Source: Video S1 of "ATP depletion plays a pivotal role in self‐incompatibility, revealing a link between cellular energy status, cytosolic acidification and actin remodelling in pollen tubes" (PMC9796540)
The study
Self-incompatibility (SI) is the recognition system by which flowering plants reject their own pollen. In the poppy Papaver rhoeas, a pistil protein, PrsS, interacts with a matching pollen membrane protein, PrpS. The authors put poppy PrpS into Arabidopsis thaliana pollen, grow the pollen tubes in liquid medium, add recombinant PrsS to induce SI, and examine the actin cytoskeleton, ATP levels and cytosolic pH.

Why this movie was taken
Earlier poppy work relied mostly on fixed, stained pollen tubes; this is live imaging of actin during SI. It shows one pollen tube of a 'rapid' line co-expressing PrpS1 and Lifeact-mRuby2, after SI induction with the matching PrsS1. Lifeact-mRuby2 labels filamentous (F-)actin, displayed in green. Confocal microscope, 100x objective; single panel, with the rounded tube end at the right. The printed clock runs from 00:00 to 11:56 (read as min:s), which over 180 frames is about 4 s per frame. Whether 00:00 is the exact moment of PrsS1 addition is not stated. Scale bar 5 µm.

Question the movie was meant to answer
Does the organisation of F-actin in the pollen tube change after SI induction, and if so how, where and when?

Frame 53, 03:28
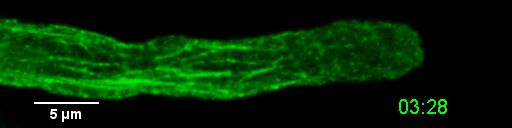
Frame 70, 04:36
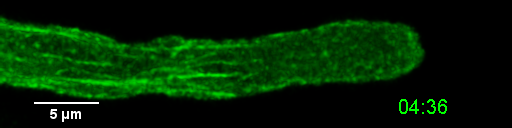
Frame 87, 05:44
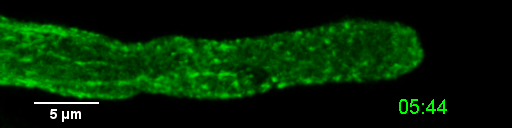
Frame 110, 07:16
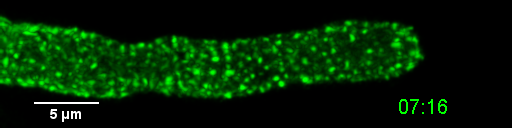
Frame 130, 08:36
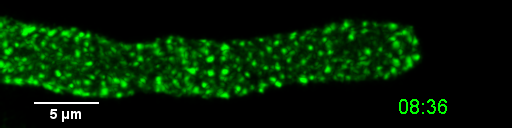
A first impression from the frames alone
The central actin bundle is replaced by a row of foci at roughly regular spacing along its former track. Seen: the rod is continuous at 05:04-05:24 and dim and beaded at 05:44. From about 06:08 to 06:48, a line of about three bright foci lies at the same distance from the flanks, spaced roughly 1 µm apart by eye. Foci on neighbouring tracks look loosely aligned with them in transverse columns. Inference: the bundle probably breaks at intervals and each piece contracts or is gathered in place, a beading-like conversion, so the foci pattern would keep a memory of the old bundles. The notes say fragments are gathered locally but do not describe a row or a spacing.

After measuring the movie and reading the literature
One actin cable breaks into three dots
In one rejected pollen tube, one of five actin cables examined visibly breaks into three pieces that each become a bright dot where they lay; the paper already pictures this very cable, and the even spacing of the dots cannot be told from chance.

What cannot be settled comes first. The cause of the breaks and the gathering mechanism are untested, and the other three movies show pH or brightfield, so repetition is not testable. The general claim that foci remember old bundles was tested and is not specific to bundles.

The first reader saw an actin rod replaced by a row of dots. That is real, for one rod of five examined in one tube. The rod ahead of the waist is unbroken until frame 83 (05:28). A gap opens at frame 84, closes, and by frame 87 (05:44) three pieces stand apart. All three continue into foci, and none arrives from elsewhere. At frame 103 the foci are 1.2-1.3 µm apart, and they stay in line to frame 132. No field shift or repeated frame explains this.

Breaking and gathering in place is the best reading of this rod, but not simple contraction. By threshold length only the middle piece clearly shortens by frame 103 (14 to 8 px); the outer two change little, though their axial spread falls. The outer two gain 68% and 56% in signal and the middle one loses 8%. Recruitment from nearby may contribute; saturation and 8-bit processing limit this.

'Regular spacing' is not supported. Equal gaps within 1-2 px arise by chance in 7-14% of draws, and 23% of arbitrary strips there hold three strong foci. Transverse columns are not significant. None of the other four rods gave an even row: one gave mainly one focus off its track, one gave two unequal foci, one faded with no foci on it until later, and one gave a single strong focus late.

Over the tube, foci do lie on earlier actin ridges above chance, including the bundle-rich rear. But the effect is as strong in the front part without thick bundles and not significant round this rod (p = 0.19). Foci form where actin already was; that is all this shows.

The paper has this event. Fig. S2f, at 328 and 376 s, is the same field as frames 83 and 95, and Fig. 1f appears to be the tip-side fragment (by eye). The authors call the route Type II, about 19% of foci, and Fig. S5c gives another cable. Fig. 5 links low pH to fragments and foci, while ATP depletion gives late, irregular aggregates. The authors do not remark on alignment or spacing in the passages read. What remains new is timing and two gap lengths, with negative tests. Many cables in many tubes would be needed to test a break interval.

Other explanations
1. Beading with a characteristic wavelength. For: two gaps of nearly equal length. Against: three foci, gap match p = 0.07-0.14; unequal fragments (11, 14, 19 px); 0 of 4 other rods give an even row. About 5%.
2. Foci formed de novo that happen to line up. Against: 3 of 3 fragments are continuous with their foci. About 5% for this rod. It may fit other foci: the rear low rod had faded before any focus appeared on its track, and the authors assign 81% of foci to short, randomly oriented fragments.
3. Partial recruitment onto remnants. For: L and R gain 68% and 56%. Against: M does not gain, and saturation and display limit the measure. Not excluded; can act together with the best reading.
4. Foci arriving from elsewhere. Against: near-vertical tracks, about 0.5 µm of drift shared with neighbours. Below 3%.
5. Focus, drift or compression artefact. Against: no shift, no repeated frames; the authors' figure shows the same. Below 3%.
6. General memory of bundles. For: whole-tube foci lie on earlier ridges above chance (frame 103: percentile 0.63 v 0.49, p < 0.001), also in the bundle-rich rear (0.68 v 0.51, p = 0.005). Against: equally so in the front part without thick bundles (0.65 v 0.49, p < 0.001); weak in the front shank (0.58 v 0.50, p = 0.02; edge-matched p = 0.05); not significant round this rod, x 180-245 (0.54 v 0.49, p = 0.19). Many p values, uncorrected. Better read as foci forming where actin already was.

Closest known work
Nearest: PMC9796540 (source, opened). Same event and same cable pictured. Left as new: only the measured break times, the gaps of 1.2-1.3 µm, and the negative tests of spacing and columns.
PMC7178406 (opened, passages): same Arabidopsis SI system with Lifeact; bundles disappear, cortical filaments fragment into small foci that grow; no row or spacing in the passages read.
PMC3545444 (opened, passages): reconstituted actin fragmented and compacted by myosin II into single foci; similar break-and-compact logic, but purified animal proteins.
PMC8635511 (abstract only): actin-cofilin rods on metabolic stress and pH change in Dictyostelium; related trigger, different structure.
No paper on regularly spaced foci along a former plant actin cable came up in five searches.

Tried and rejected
Regular spacing by gap equality: p 0.07-0.14. Nearest-neighbour statistics: whole-tube foci at the lower threshold are slightly more spread than hard-core random points (9.31 v 8.55 px; CV p = 0.04), but not strong foci (CV p = 0.88), and the detector's minimum distance contributes. Transverse columns: not significant in any window. Bundle memory: real overlap, not specific to bundles, not significant round this rod. Earliest bundles (frames 1-14) do not predict foci (p = 0.09-0.62); later windows do better. Even row in other rods: 0 of 4. Other movies show no actin. A check returned nothing and was redone as a check. My first version said that each piece shortens; the threshold lengths show this clearly for one of three, so I narrowed it.

